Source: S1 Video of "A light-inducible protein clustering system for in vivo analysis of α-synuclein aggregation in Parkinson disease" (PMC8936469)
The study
The authors build an optogenetic tool for controlling the behaviour of α-synuclein, a protein linked to Parkinson disease, with blue light, and test it in cultured cells and in the mouse brain.

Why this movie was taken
It is part of the basic live-imaging test of the tool. HEK-293T cells transiently express human α-synuclein fused to CRY2olig (a blue-light-responsive mutant of a plant cryptochrome) and to mCherry. The single panel is confocal fluorescence shown in grey; brightness reports the mCherry-tagged fusion protein. The caption gives 488 nm light (15.5 µW/mm²) every 30 s, each followed by a 5 s acquisition at 555 nm; the methods instead give a frame every 2 min, so the exact interval is unsure. The printed clock (read as h:mm:ss) runs from 0:00:00 to 0:39:28. Scale bar 10 µm. Separate movies show control constructs: one without α-synuclein, and one with α-synuclein lacking its NAC region.

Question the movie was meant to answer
Does the distribution of the α-synuclein fusion protein within the cells change during repeated blue-light stimulation and, if so, when, where and how?

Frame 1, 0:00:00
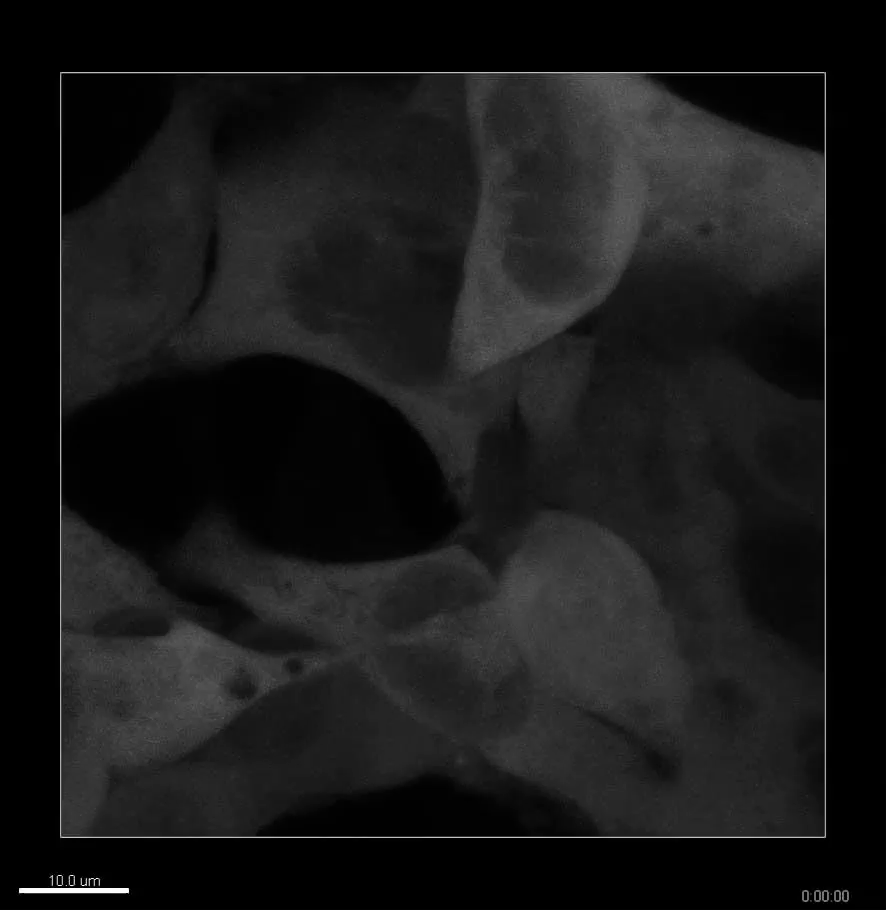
These HEK-293T cells are making a fusion of three parts: α-synuclein, a small, largely disordered protein that can self-assemble through its NAC region; CRY2olig, the light sensor; and mCherry, the reporter. In other work, blue light excites the flavin in CRY2olig and drives it to oligomerise within seconds to minutes, then it relaxes slowly in the dark. Repeated pulses should therefore keep the sensor active and hold many α-synuclein copies close together. The experiment asks whether that crowding pulls the protein out of its dispersed state into clusters, and where in the cell this happens.

At the start the fusion is dispersed: it fills the cytoplasm smoothly, right up to the cell edges, with no distinct bright clusters. Several cells hold less of it in a large oval nucleus, as in the brightest cell at the top; at roughly 100 kDa, the fusion probably enters through nuclear pores poorly. Small round dark spots in a few cells are probably vacuoles or other organelles that exclude it. Expression differs strongly between neighbours, as expected from transient transfection, and the darkest areas are either cell-free or occupied by non-expressing cells. That spread matters, because self-assembly usually depends on concentration. Diffuse signal cannot rule out oligomers too small to resolve.

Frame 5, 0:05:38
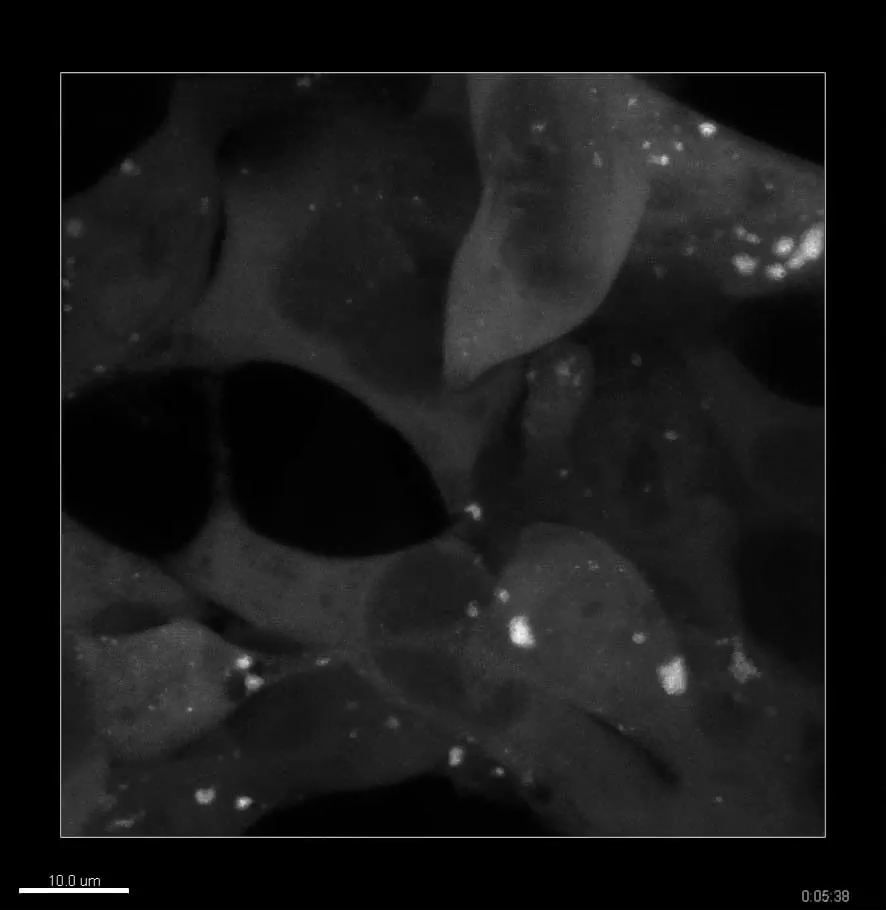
The light-activated fusion is leaving its dispersed state and condensing into clusters. Distinct puncta are present in many cells at 0:02:49, and the two large clusters in the rounded cell already cover about 4 µm² each by then. By 0:05:38 puncta are nearly twice as numerous across the field, and those two bodies have grown to about 5 µm², roughly 3 µm long. Nucleation is therefore fast and growth continues, probably as CRY2olig links fusion molecules together and small clusters capture more protein or merge. The diffuse pool in the upper-right cell dims unevenly, and by only about 5% overall, no more than a NAC-deleted control without such clusters fades in the same time. Recruitment of existing protein is likely, since five minutes is too short for much new synthesis, but this early dimming does not prove it. A slight focus shift cannot account for clusters across so many cells.

Most clusters lie in the cytoplasm, some beside the vacuole-like spots. Expression alone does not predict the response: the brightest cell and a large pale cell stay mostly diffuse, while a dimmer cell near the bottom clusters strongly. Local nucleation sites or cell state may matter. This movie alone cannot separate α-synuclein's contribution from CRY2olig's, or show whether the clusters are liquid, solid or amyloid.

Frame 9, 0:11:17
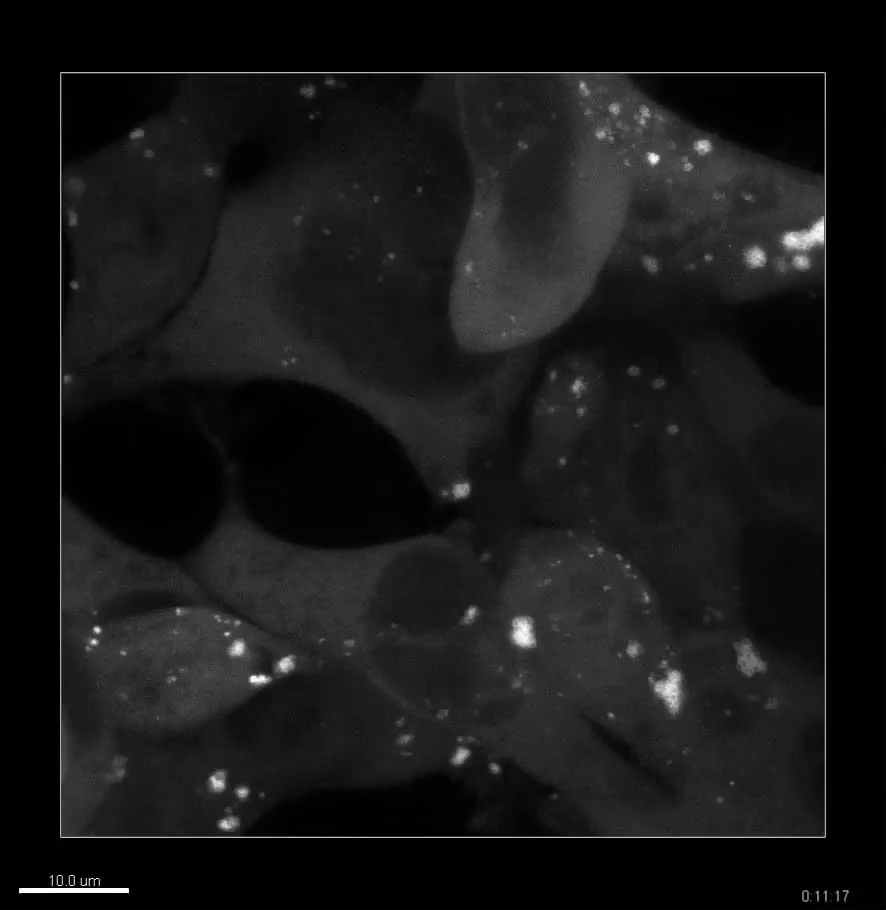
The fusion is still nucleating new clusters under continued stimulation, while the oldest large ones change more slowly. Between 0:05:38 and 0:11:17, detectable puncta rise by more than half, from about 76 to 120 across the field. The clearest new population lies just inside the cell edge. In the rounded cell a row of dots is faint at 0:08:27 and brighter by 0:11:17; in the lower-left cell a row is clear along the upper edge at 0:08:27 but has given way to fewer, brighter dots by 0:11:17, so growth or clumping may already follow nucleation there. α-Synuclein binds acidic membranes in other work, so the membrane or cortex may favour assembly, although trapping of drifting clusters would look similar.

The two large clusters in the rounded cell persist, one a compact oval and the other irregular, and the group beside the vacuole-like spots in the lower-left cell rearranges without rounding into one drop. This argues against rapid liquid-like fusion, though small clusters packed together below resolution could look the same. In the upper-right cell, large clusters gather closely and may be merging.

The brightest cell draws in its pointed tip by about 3 µm to a blunt end yet remains mostly diffuse with only a few small puncta, so expression level still does not predict clustering. Its shape change cannot be tied to the fusion from this movie.

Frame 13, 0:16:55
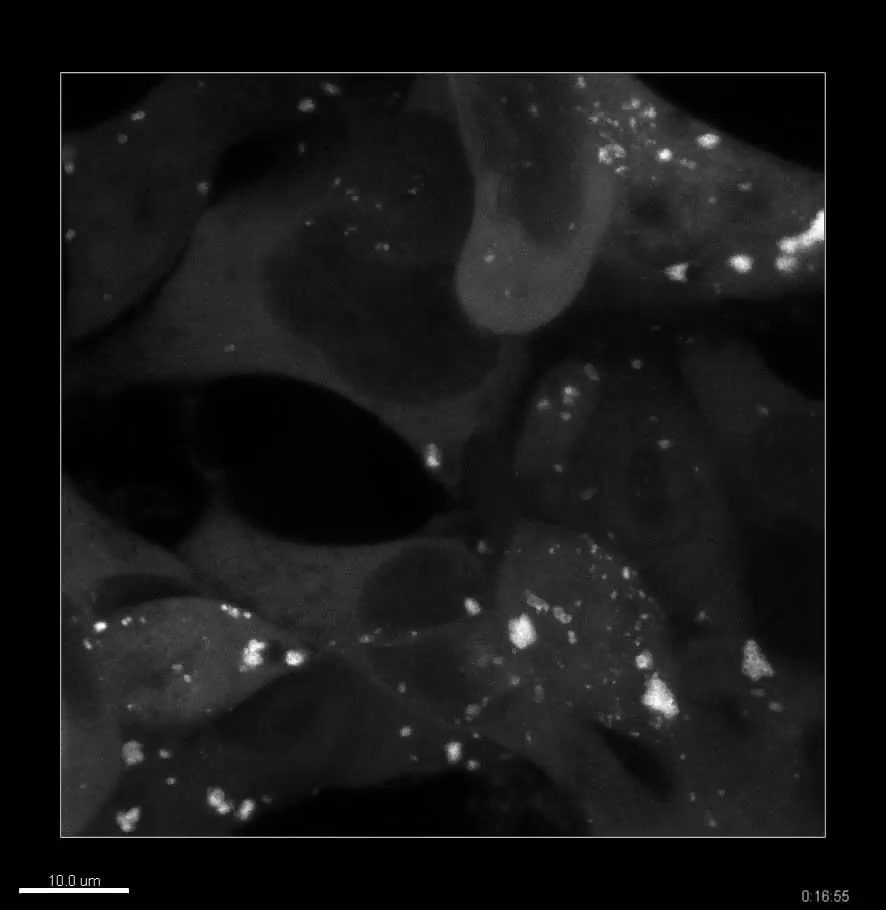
The fusion is now consolidating by clumping as well as nucleating. In the lower-left cell, three large clusters are still separate at 0:14:06. By 0:16:55 there are two, one of them a lobed body that two clusters probably formed by joining. It has not rounded into a drop, which strengthens the case for sticky, slowly relaxing material, although overlap in depth could imitate joining.

Nucleation continues most clearly in the rounded cell, where puncta now spread through the cytoplasm as well as along the edge, and elongated, irregular clusters appear beside one of its large persistent clusters. Assembly is therefore not confined to the membrane. In the upper-right cell, small puncta increase by 0:14:06, and a knobbly, ring-like group appears by 0:16:55, perhaps gathered around a vesicle.

The cell with the highest starting signal rounds its tip and withdraws further but stays mostly diffuse. Large pale cells also keep a diffuse pool, so conversion remains incomplete and uneven.

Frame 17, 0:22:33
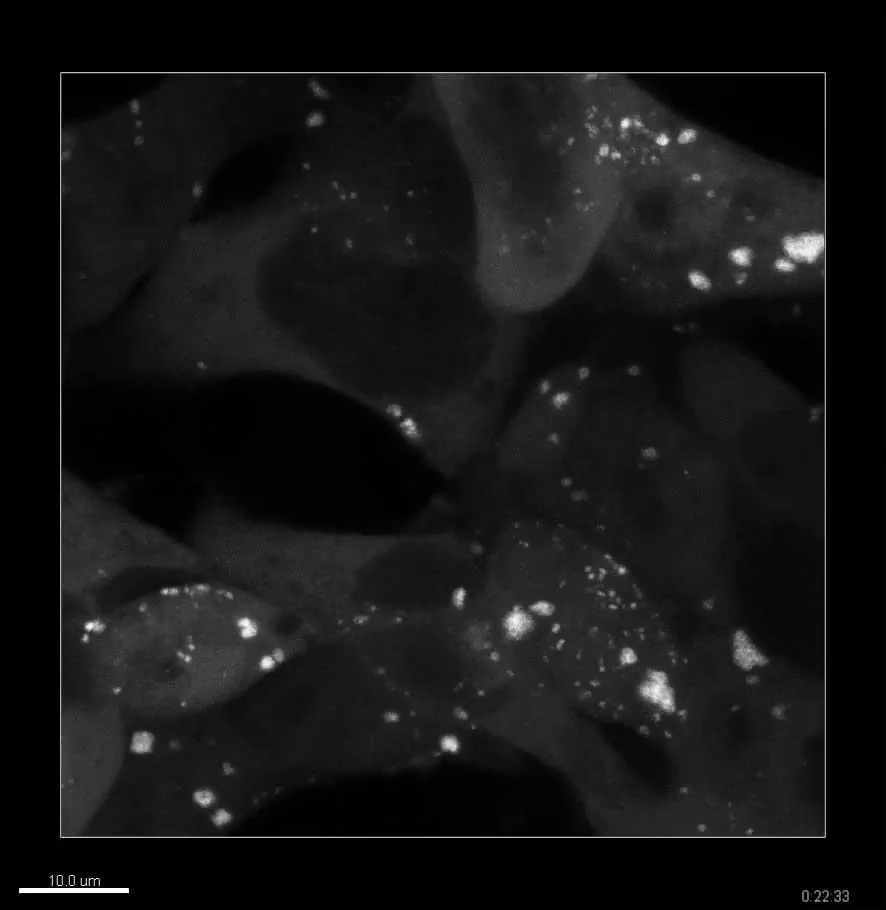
The fusion is now mostly reorganising existing clusters, with slower nucleation: across the field the number of puncta barely changes, from about 134 to 140. In the upper-right cell, the large clusters were already joined as one lobed body about 6–7 µm long at 0:16:55; by 0:22:33 the visible part is more compact, about 4 µm long, although the field edge cuts it off. In the rounded cell, the elongated clusters beside the large one give way to a compact oval cluster, while its two big clusters persist. Two clusters near the bottom also become rounder by 0:22:33, so some material probably relaxes over minutes. That softens my earlier case against rounding, though rotation or depth changes could contribute.

Small puncta remain numerous along the rounded cell's cortex and line the lower-left cell's upper edge. The ring-like group in the upper-right cell has become separate puncta, which weakens my vesicle idea.

The initially brightest cell shows more faint puncta, perhaps from delayed nucleation, although its nucleus leaves the optical section and returns over this interval, so a shift in depth could bring different puncta into view. Its diffuse pool dims only modestly, which bleaching can explain.

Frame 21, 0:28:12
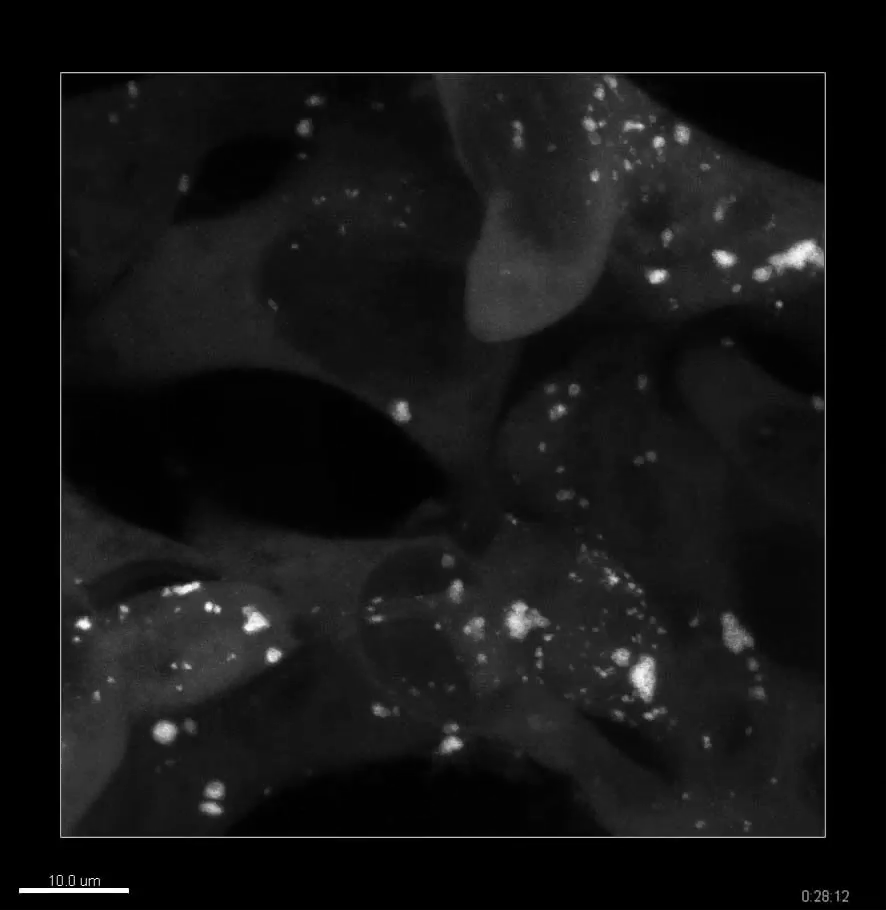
The fusion is coarsening locally: in some places small clusters gather into fewer, larger bodies, while the total number of puncta hardly changes and clear new nucleation is scarce. Along the lower-left cell's upper edge, the row of separate puncta thins by 0:25:22 and gives way to a short bright bar by 0:28:12. In the rounded cell, the compact oval cluster comes into contact with its large neighbour and makes a branched body. Contact and sticking probably drive this, since exchange through the diffuse pool would not need clusters to meet.

The two clusters beside the large dark central area become one, and this body is mobile: it has been moving along that border, advances more than 5 µm by 0:25:22, then returns about 4 µm by 0:28:12. Back-and-forth transport or movement of the cell edge could do this; whole-field drift is far too small.

Joining is not automatic: two clusters near the bottom turn about each other and press together yet stay distinct, while a neighbour becomes rounder. Slow-relaxing or gel-like material fits both. In the rounded cell, a curved strand seen at 0:25:22 is gone by 0:28:12, and a change in focus may explain part of this.

The initially brightest cell pushes its blunt tip out again by 2–3 µm, so its withdrawal was reversible. Its faint tip puncta have largely disappeared, weakening my suggestion of delayed nucleation.

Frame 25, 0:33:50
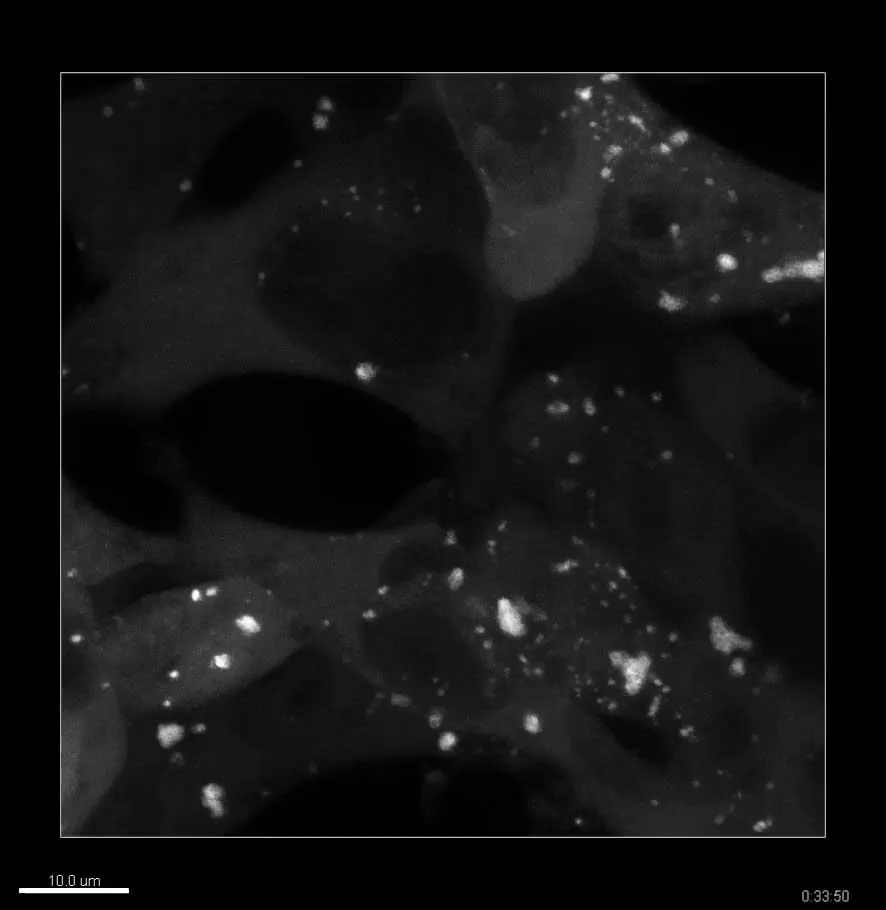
The fusion protein is still coarsening by contact, and the joined bodies keep their lobes. In the rounded cell, the second of the two large clusters and its compact neighbour come together between 0:28:12 and 0:33:50 as one branched body. The pair near the bottom that had stayed distinct now looks like a single lobed cluster. Its rounder neighbour has turned irregular again, so I gave its rounding too much weight; sticky, slowly relaxing material fits better, although rotation and depth still matter.

Some apparent joins were not lasting: the lower-left cell's bright bar gives way to separate puncta, so it was probably an alignment or loose contact.

The travelling cluster beside the large dark central area advances again, about 5 µm along that border in two steps, and is now about 16 µm from where it was at 0:02:49. Despite its earlier reversal, a net displacement this long suggests cytoskeletal transport or flow along the cell edge. The initially brightest cell withdraws its tip again, mostly after 0:31:01, and remains largely diffuse.

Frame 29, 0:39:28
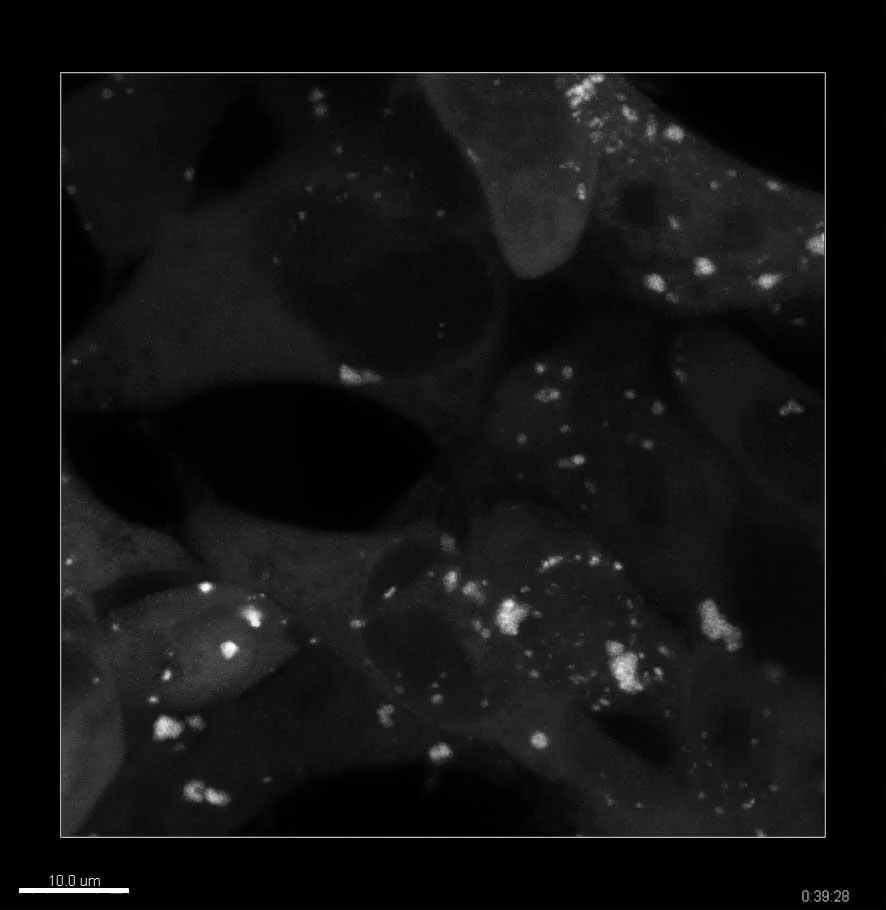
The fusion protein's clusters now mostly rearrange rather than convert further: they stick, turn and move, while many cells keep a diffuse pool. In the lower-left spindle-shaped cell, two large clusters show distinct lobes at 0:36:39 but look compact by 0:39:28. Both lose about 40% of their visible area at once, so rotation or movement in depth explains this better than tighter packing. The joined pair near the bottom again shows two lobes side by side, so contact has not produced full mixing. The rounded cell's branched body persists.

The cluster beside the dark central area slips back about 3 µm by 0:36:39, then advances about 3.5 µm by 0:39:28, ending little beyond its position at 0:33:50. That stop-and-return motion fits bidirectional transport or a moving cell edge better than steady one-way transport. In the dim cell at far right, a bright cluster lies over the nucleus at 0:39:28; a similar one sat at the field edge around 0:31:01 and fainter ones lay along the cell border in between, so it probably moved or returned to focus rather than formed anew. The large body in the upper-right cell is sliding out of view, so its shrinkage is not dissolution.

The initially brightest cell retracts about 2 µm further and stays largely diffuse. Overall, clustering starts within about three minutes and persists under repeated light; reversibility, amyloid structure and α-synuclein's specific contribution need other tests.

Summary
Blue light activates CRY2olig, which in other work oligomerises and would here bring many α-synuclein copies together. At 0:00:00 the fusion is dispersed through the cytoplasm and weaker in several nuclei. Puncta are present in many cells by 0:02:49, when the rounded cell's two largest are already about 3 µm long. Detectable puncta then rise to about 120 across the field by 0:11:17, including rows just inside cell edges, and level off at roughly 130–145 from 0:14. After about 0:17 the main change is rearrangement and local coarsening: clusters meet, stick and form bodies several micrometres across. Some look rounder for a time, others stay lobed, and some apparent joins come apart. One cluster travels about 16 µm net along a cell edge, with reversals.

Diffuse signal in the rounded cell falls by about half over the movie, but by only about a third in the initially brightest cell and in a pale cell with few clusters. The NAC-deleted control, which stays diffuse in the cytoplasm, also fades by about a third. Most of the fading is therefore probably bleaching; the extra loss in the rounded cell suggests recruitment into clusters, although focus may contribute.

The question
Yes: the fusion's distribution changes from diffuse to clustered during stimulation. The movie answers when and how it looks clearly, but where only partly. The 0:00:00 frame shows no distinct clusters; those at 0:02:49 and 0:05:38 show rapid onset and growth; 0:11:17 shows cortical puncta; 0:28:12 to 0:39:28 show larger, persistent bodies. Most clusters appear cytoplasmic, but a single plane cannot assign puncta overlying nuclei. The movie alone cannot give the cause; its companions help. Without α-synuclein, clusters form early mainly inside nuclei, as known for CRY2olig, which gathers at nuclear speckles (PMC5482817); cytoplasmic clusters are few until they multiply late in the brightest cells. Without the NAC region, only faint nuclear spots appear and the cytoplasm stays diffuse for about 40 minutes. Later work with the same tool likewise found no aggregates without light or without NAC (PMC10638290). With light confined to a small circle, clusters appear in the targeted cell while its neighbour stays mostly diffuse. Early, strong cytoplasmic clustering thus probably needs both light and NAC-dependent self-association, although expression differs between fields. None of this tests reversibility or amyloid structure.

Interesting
1. Initial brightness does not predict clustering. The brightest cell and a large pale cell put only a few per cent of their signal into clusters, whereas a dimmer cell near the bottom puts in about 15–20%. Cell state, chaperones or local nucleation sites may set the threshold. I am confident of the mismatch in this plane, but not of its cause. Test: measure expression against clustered fraction in many cells, in three dimensions, then perturb chaperones.

2. Clusters stick yet often keep lobes, as in the rounded cell's branched bodies and the pair near the bottom. This could mean gel-like or solid material, or packed small clusters. Late cytoplasmic clusters without α-synuclein also look lobed, so the shape need not come from α-synuclein. Moderately sure; rotation and depth can mimic joining. Test: photobleaching recovery within clusters of both constructs, fast volumetric imaging, amyloid dyes and electron microscopy.

3. Rows of puncta form along some cell edges, especially in the rounded cell. Membrane binding by α-synuclein could favour assembly there, but the control without α-synuclein also develops late puncta near the edge of its brightest cell, so the cortex may simply trap clusters. Confident of the location, unsure of the mechanism. Test: a membrane marker, membrane-binding mutants, and cortical puncta scored in both constructs at matched expression.

